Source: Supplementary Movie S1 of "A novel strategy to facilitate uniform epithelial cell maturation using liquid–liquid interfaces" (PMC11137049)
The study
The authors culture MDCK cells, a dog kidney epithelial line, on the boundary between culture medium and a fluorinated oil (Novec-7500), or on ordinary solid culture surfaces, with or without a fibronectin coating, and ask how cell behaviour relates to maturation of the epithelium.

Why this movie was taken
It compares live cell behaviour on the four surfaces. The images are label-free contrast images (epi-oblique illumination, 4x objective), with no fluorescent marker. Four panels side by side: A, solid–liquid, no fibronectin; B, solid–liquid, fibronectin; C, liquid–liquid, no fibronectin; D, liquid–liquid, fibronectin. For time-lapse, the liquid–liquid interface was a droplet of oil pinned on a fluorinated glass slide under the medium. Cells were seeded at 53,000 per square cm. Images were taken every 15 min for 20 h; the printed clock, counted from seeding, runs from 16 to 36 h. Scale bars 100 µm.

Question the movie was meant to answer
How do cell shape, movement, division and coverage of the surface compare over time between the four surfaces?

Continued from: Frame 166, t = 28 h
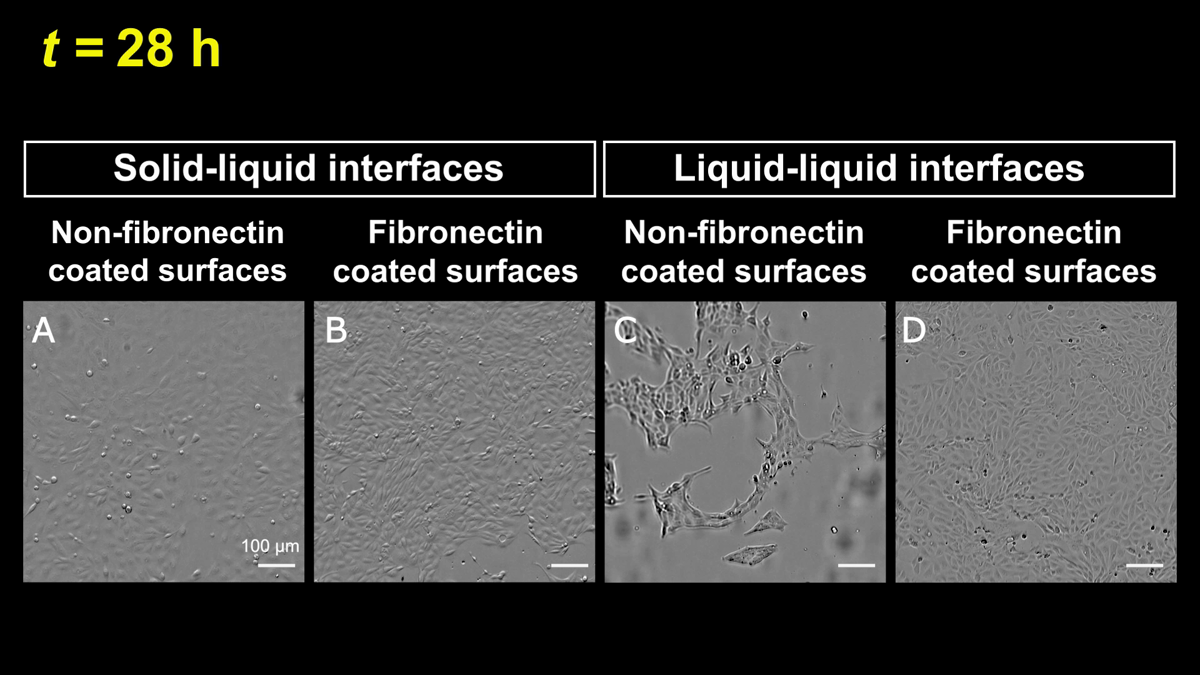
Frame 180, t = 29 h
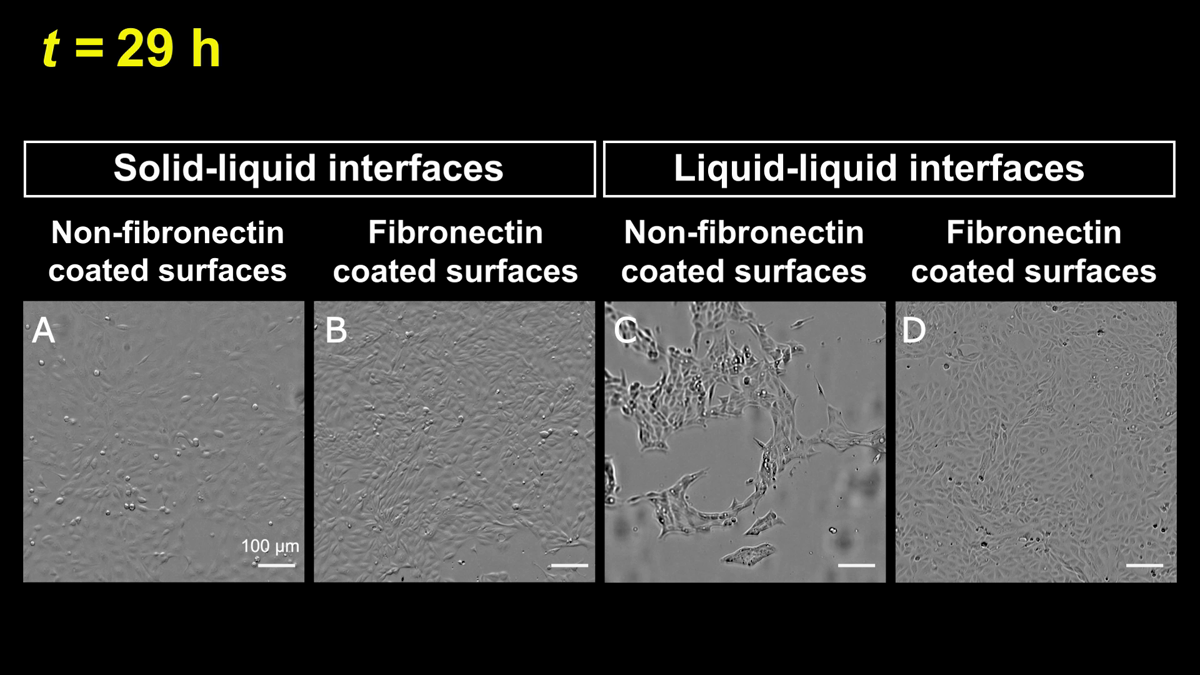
On bare oil, the MDCK network keeps trading one connection for another. The crescent's taut horn first collapses into a short, blunt stub, then regrows as a broader, pointed process, as expected if a protrusion loses its anchor and actin-driven extension rebuilds it. The crescent also gains a thin link to the group on its far side through the spindle cell that lay between them, while its tether to the central strand becomes ragged and narrow. Tension may be shifting to the new anchor, but the timing alone does not prove it. The outgrowth on the right-hand strand withdraws its fine spike to a blunt end but keeps its broad, spread base. The free cell beyond it rounds, then stretches into a spindle pointing back at the outgrowth, so it is alive and probably seeking traction.

On fibronectin-coated oil, the lower gap finally closes, leaving mainly the corner gap. On fibronectin-coated solid, the arc of cells straightens above a still-open gap, and bright round cells, possibly mitotic, appear. On uncoated solid, plump and rounded cells persist beside a small opening among them, while flat cells elsewhere narrow other gaps.

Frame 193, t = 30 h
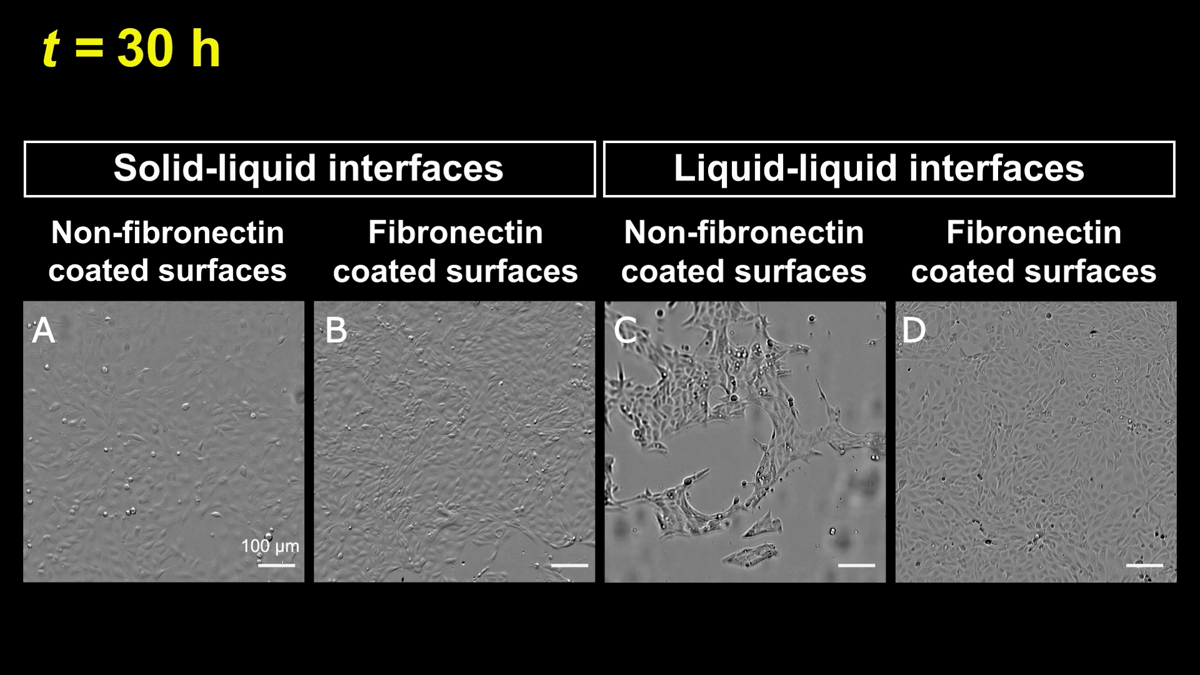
On bare oil, the crescent is shifting its support from one neighbour to another. Its tether to the central strand first holds as a narrow cord, then thins into a row of rounded cells with breaks. Meanwhile the link on its far side fills out into a more continuous line of cells. This strengthens the 29 h idea that tension is moving to the new anchor, although failure of weakly attached tether cells alone could look the same. The crescent keeps its concave inner edge and pointed horn, so the remaining contacts still carry load.

Elsewhere the free spindle cell near the upper group rounds up late in the hour, through lost anchorage or mitosis. The spindle beyond the right-hand strand meets its outgrowth soon after 29 h and becomes a long, taut process at its tip, so the free cell has been captured.

Fibronectin-coated oil keeps closing its corner gap, with scattered dark bodies. Fibronectin-coated solid keeps its lower-right gap, somewhat narrower, and shows fewer conspicuous round cells. On uncoated solid, many of the contracted cells take elongated shapes again, so much of that rounding was reversible.

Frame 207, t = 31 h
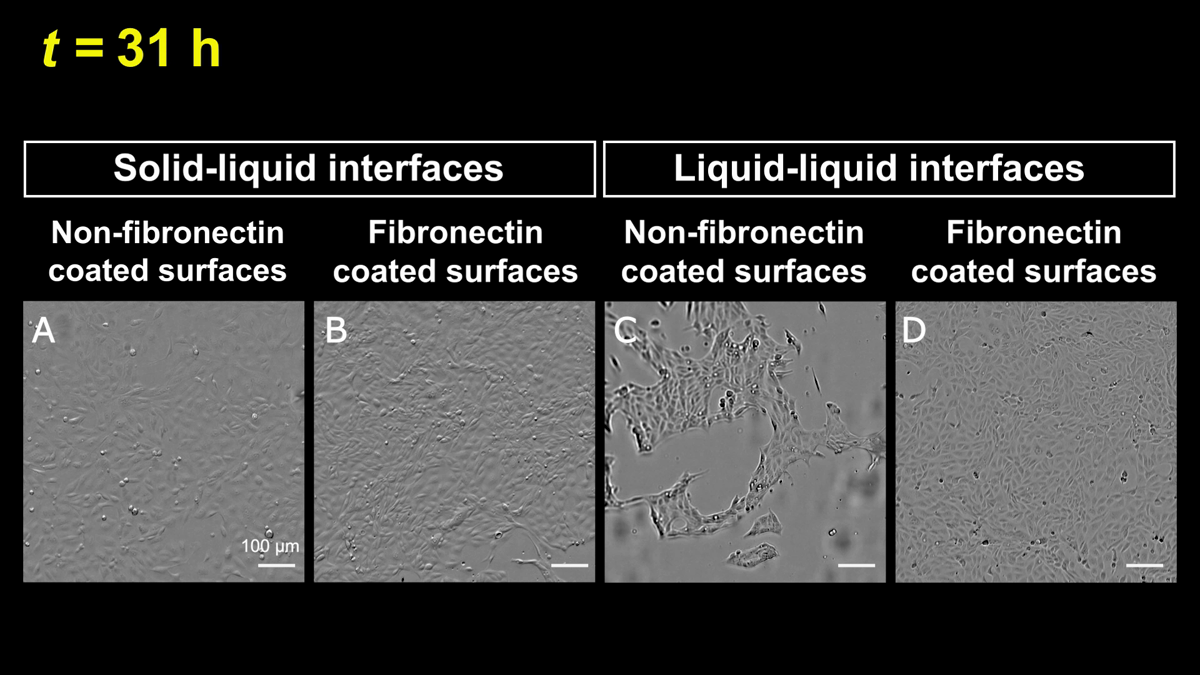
On bare oil, MDCK cells pull back from contacts that cannot hold. The long process from the right-hand strand loses the cell at its tip, which is left as a detached spindle, and withdraws to a blunt end; their union lasted about an hour. The upper group's side arm also shortens as its end cell breaks away. Fine parallel processes persist on the strand's shoulder below it. Inside the bridge's small enclosed gap, stretched cells give way to a cluster of rounded bodies, consistent with lost anchorage, although division or death is possible.

The crescent keeps its far-side link as a firm cord, but its beaded tether to the central strand becomes nearly continuous again. This weakens my idea that tension was moving from one anchor to the other; both may share it. Its horn shortens to a fine point.

On fibronectin-coated oil, cells divide within the packed sheet: a dark, elongated cell becomes two bodies that flatten into their neighbours within about half an hour. A small corner gap remains. On fibronectin-coated solid the lower-right gap shrinks, with more round cells, some possibly mitotic. Uncoated solid slowly narrows its last gaps.

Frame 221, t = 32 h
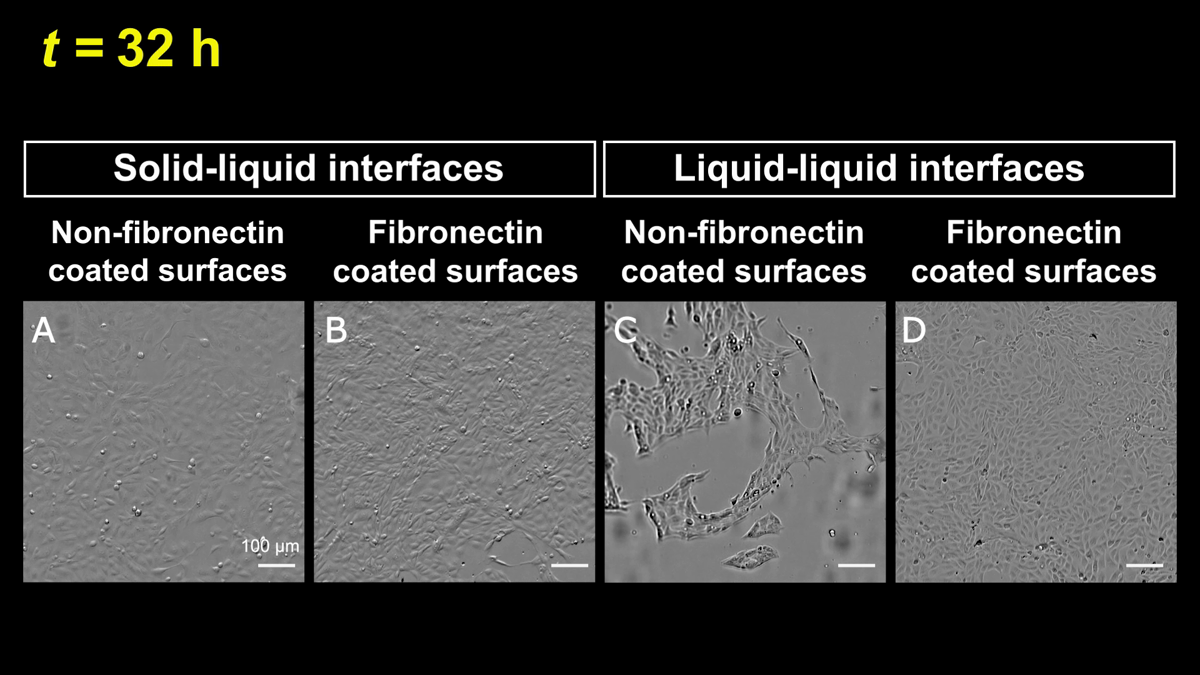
On bare oil, MDCK cells extend one long connection while losing another. The right-hand strand, blunt at 31 h, pushes a pointed process upward, which lengthens into a thin, beaded cord reaching close to the upper group. It incorporates the free spindle and reaches toward the cell beside that group's retracted arm, so withdrawal did not end the attempt to reconnect.

The crescent's far-side link, a firm cord at 31 h, parts late in the hour, leaving a blunt crescent end and a separate cluster across the gap. Its tether to the central strand stays continuous, which argues against my 29–30 h idea that load was shifting to the far anchor. Inside the bridge, the cluster of rounded bodies gives way to flatter cells with one dark round body, so many probably re-anchored.

Fibronectin-coated oil keeps a shrinking corner gap in an otherwise closed sheet. Fibronectin-coated solid keeps its lower-right gap, now with a rounder border, perhaps under shared tension. On uncoated solid, flat and elongated cells continue to fill the remaining openings.

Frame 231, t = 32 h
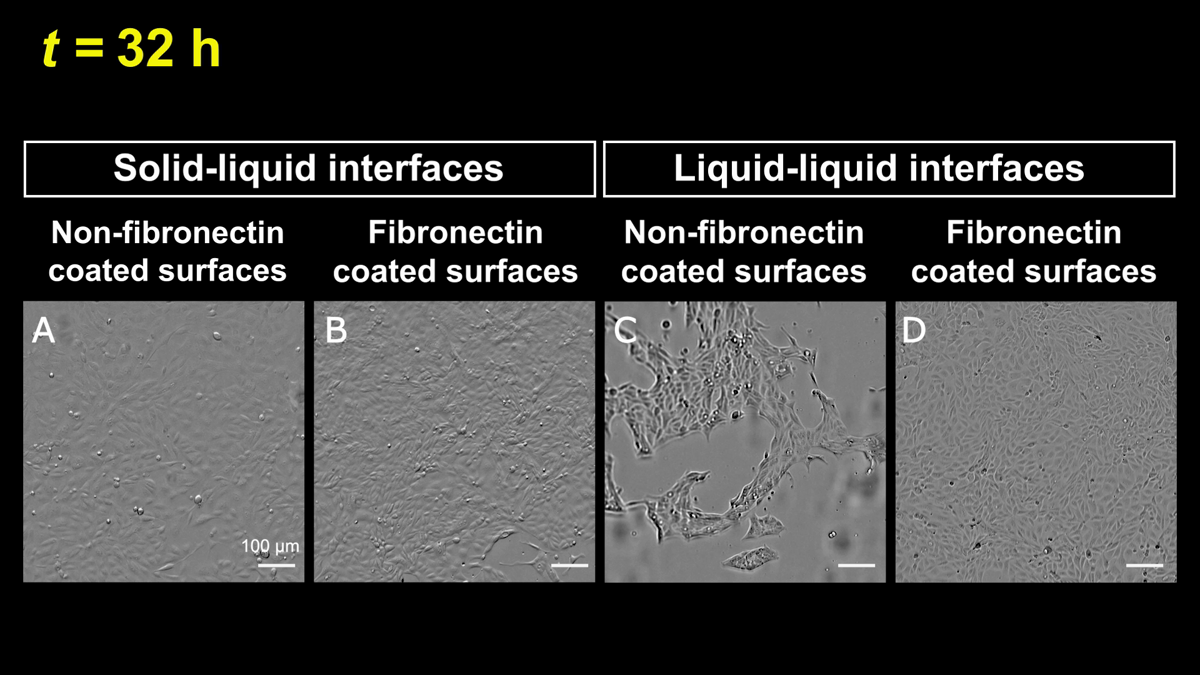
On bare oil, an MDCK cell divides far from any neighbour. A free spindle out on the open interface rounds into a single body, becomes two touching round bodies within about 15 minutes, and ends as two elongated daughters moving apart. This sequence fits mitosis well, so a cell can complete division there without supplied fibronectin or junctions.

The network still exchanges connections around it. The long cord from the right-hand strand touches the upper group early on, then parts. Its cells now lie partly in a beaded arm of the upper group and partly in a shorter, angular process on the strand, as expected if contraction pulls a poorly anchored chain toward both ends. The crescent regains its far-side link early as a fine process, so the break at 32 h was brief. Its body narrows, probably because actomyosin tension is again carried between the two tethers. A free cell in the pocket between the left island and the upper group rounds up late, through mitosis or lost anchorage.

Fibronectin-coated oil keeps only a small corner gap. On fibronectin-coated solid, elongated cells make the lower-right gap's border irregular again, weakening the shared-tension idea. Uncoated solid continues to fill its gaps.

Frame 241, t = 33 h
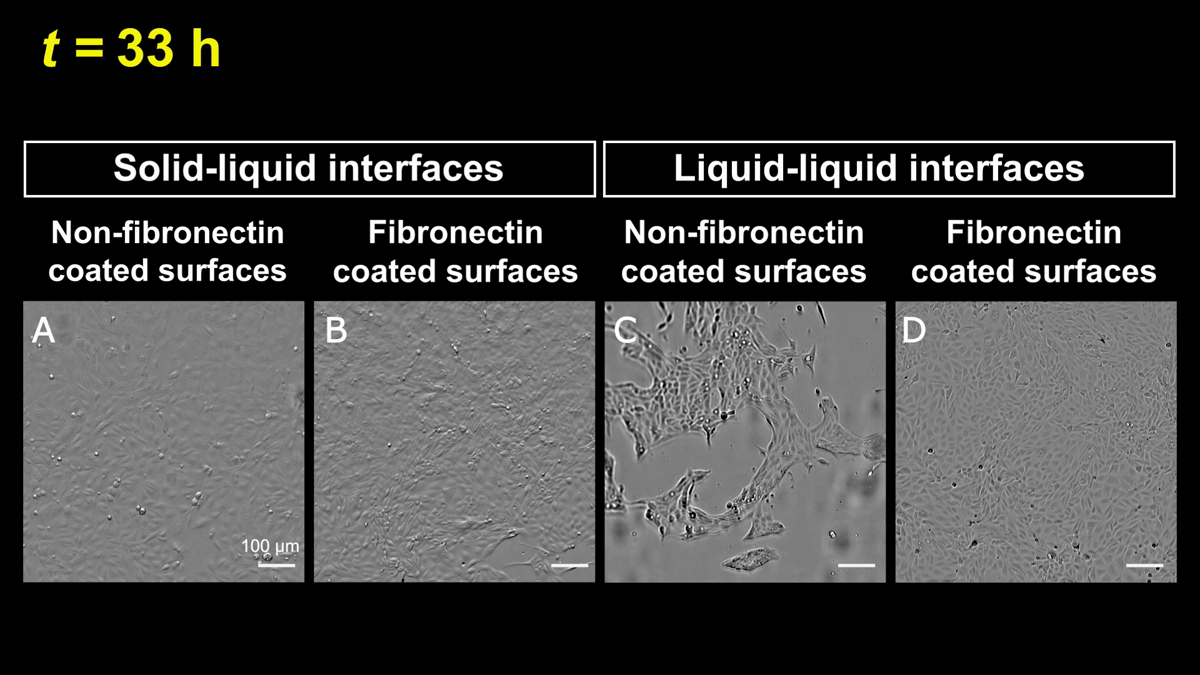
On bare oil, a second MDCK cell divides. The cell in the pocket beside the upper group, which rounded up late in the last interval, becomes two touching round bodies that separate and elongate as daughters. This settles my mitosis-or-lost-anchorage question in favour of mitosis for that cell.

The network continues to contract around it. The right-hand strand draws its angular process into a shorter, broader lobe, leaving a small oval cell beyond it, while the upper group's beaded arm shortens, leaving a spindle-shaped cell apart. The crescent keeps its thin far-side link, but its lower corner pulls in and several of its cells round up beside a dark cleft, probably through lost anchorage, although mitosis or death is possible. A small isolated patch below sends a point toward the crescent's tether. The left island pushes a forked process into the large gap, perhaps seeking a new anchor.

On fibronectin-coated solid, elongated cells narrow the lower-right gap. On fibronectin-coated oil, the corner gap all but closes. Uncoated solid changes little, its flat cells now nearly continuous.

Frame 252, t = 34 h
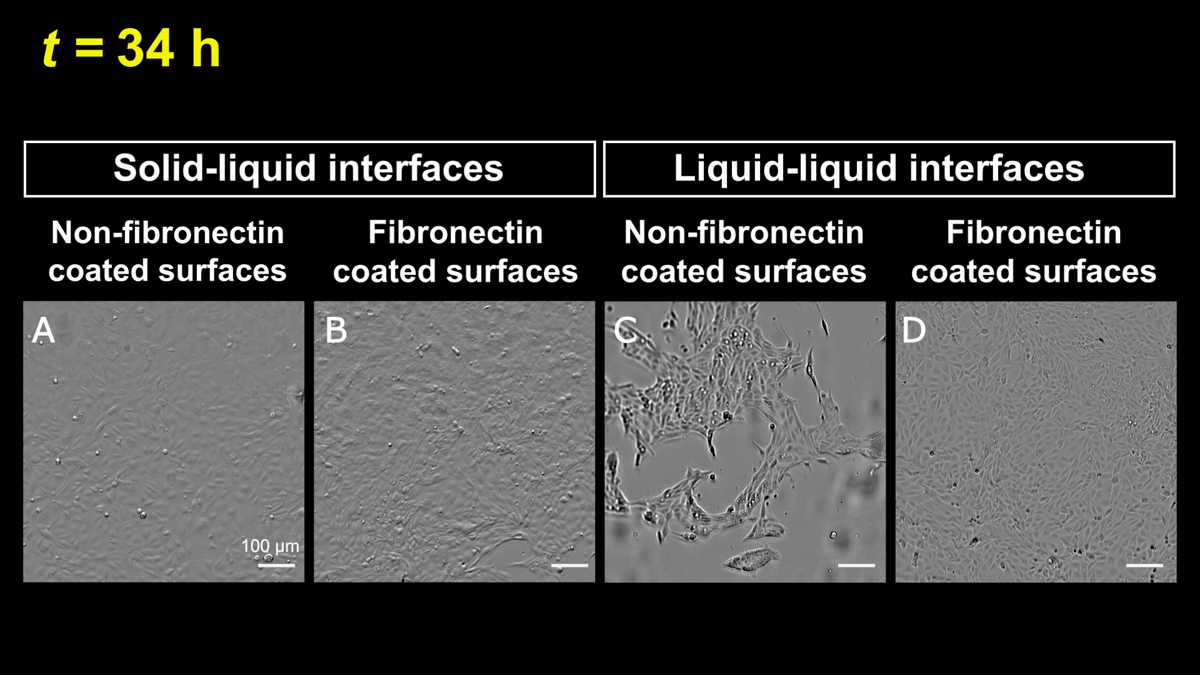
On bare oil, free MDCK cells and edge cells keep testing the open interface. The angular cell left beyond the upper group's arm stretches into a long spindle, and its tapering lower end meets the right-hand strand, as if traction were drawing it between two weak footholds. In the pocket beside the upper group, the one elongated daughter still in view rounds up, and two touching round bodies lie there by the end. A second division would be too soon for a daughter, so its sister has probably rejoined it, or another cell has moved in.

The left island's forked process consolidates into one longer prong that still lacks an anchor. Below the crescent, the isolated patch joins the tether by a fine process. The crescent's cleft becomes less distinct and its far-side link persists, but its horn narrows and ends in a round body. A stretched cell on the central strand's inner edge rounds up late, through lost adhesion or mitosis.

On uncoated solid, round cells become fewer, and one divides into a pair that flattens. Fibronectin-coated solid keeps a narrow lower-right gap. On fibronectin-coated oil, two small holes open in the sheet near its upper edge, perhaps where tension pulls neighbours apart.

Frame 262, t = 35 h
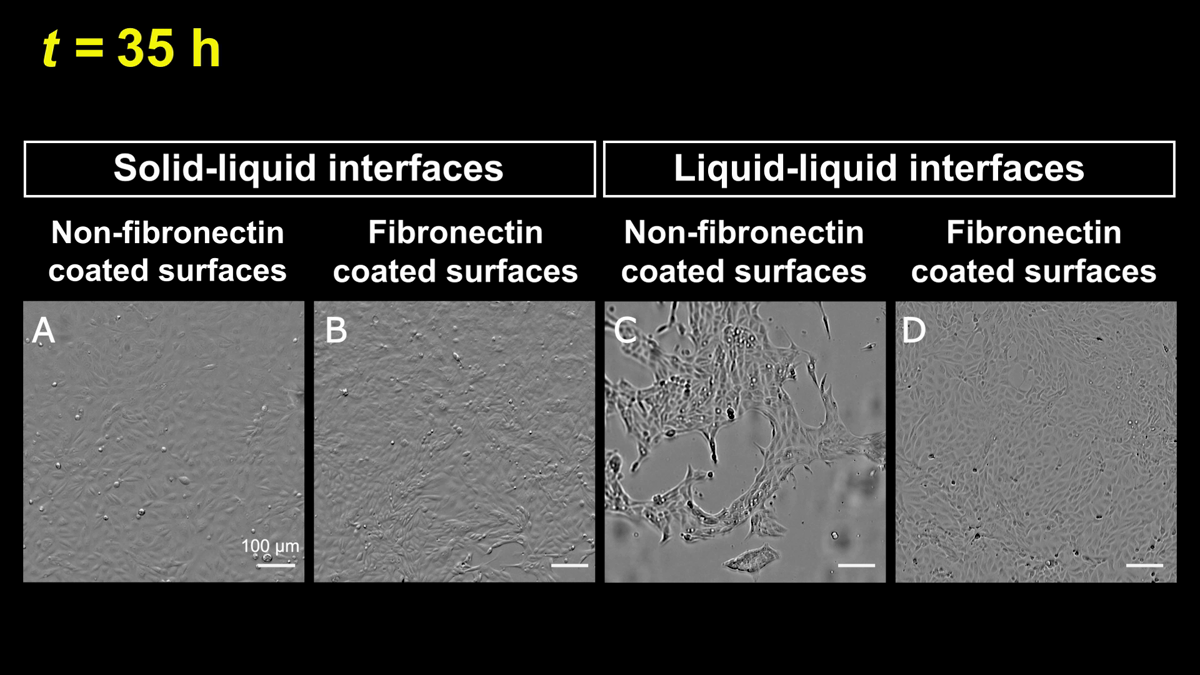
On bare oil, MDCK cells turn long-range reach into a bridge. The free spindle held at the right-hand strand leans toward the upper group, and by 35 h a fine process from that group meets its upper end, enclosing a second gap. This matches the traction I inferred at 34 h. Below, the isolated patch broadens its contact with the crescent's tether, and the crescent's far-side link thickens, so attachment is adding area there. In the pocket beside the upper group, the two compact cells separate and lengthen into spindles. A lone spindle near the upper edge thins.

Inside the left island, flat cells give way to a row of rounded bodies, probably where contraction has exceeded anchorage; mitosis or death is possible. The cleft beside the crescent's horn reopens, so re-anchoring there did not last. The rounded cell on the central strand's inner edge lengthens and flattens along it, which fits either re-spreading or completed division. The left island's prong remains unanchored.

On fibronectin-coated oil, a small hole near the upper edge widens to about 60 µm, so the closed sheet can still open locally. Fibronectin-coated solid keeps a small lower-right gap; uncoated solid shows a few more round cells, possibly mitotic.

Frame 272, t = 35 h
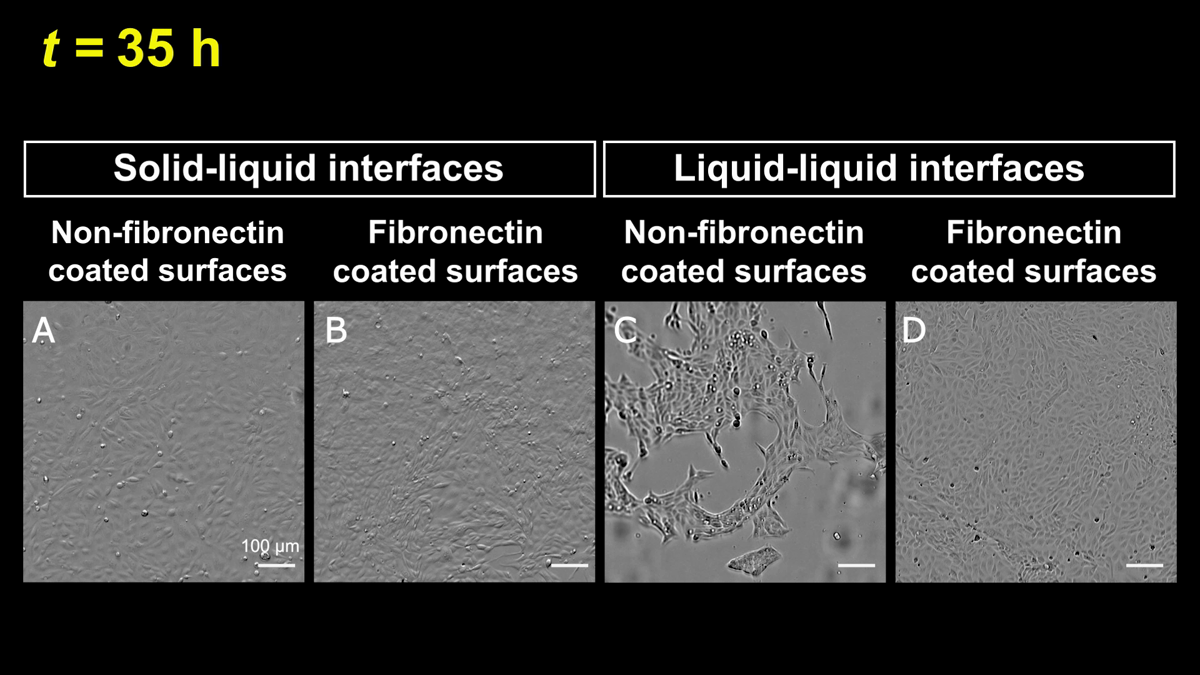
On bare oil, cells in the left island probably divide and re-spread, offsetting the local loss of anchorage I reported. A dark, oval cell on the island's lower edge becomes two touching round bodies, which flatten into the edge. This sequence fits mitosis followed by daughter spreading. The row of rounded bodies within the island also gives way to flatter, angular cells, so most of that rounding was reversible and does not indicate widespread death.

The lower network gains real area. The crescent's far-side link fills into a broad band, so crescent and neighbouring group now form one sheet. The bridge from the right-hand strand to the upper group holds, although one of its cells rounds. At the crescent's horn, the round body beyond the tip is replaced by a pointed process, probably as that cell re-extends. The island's prong tilts but finds no anchor, and the large gap stays open, consistent with limited traction at the weakly held interface.

On fibronectin-coated solid, elongated cells now nearly fill the lower-right gap. On fibronectin-coated oil, the small hole near the upper edge shrinks again; uncoated solid changes little.

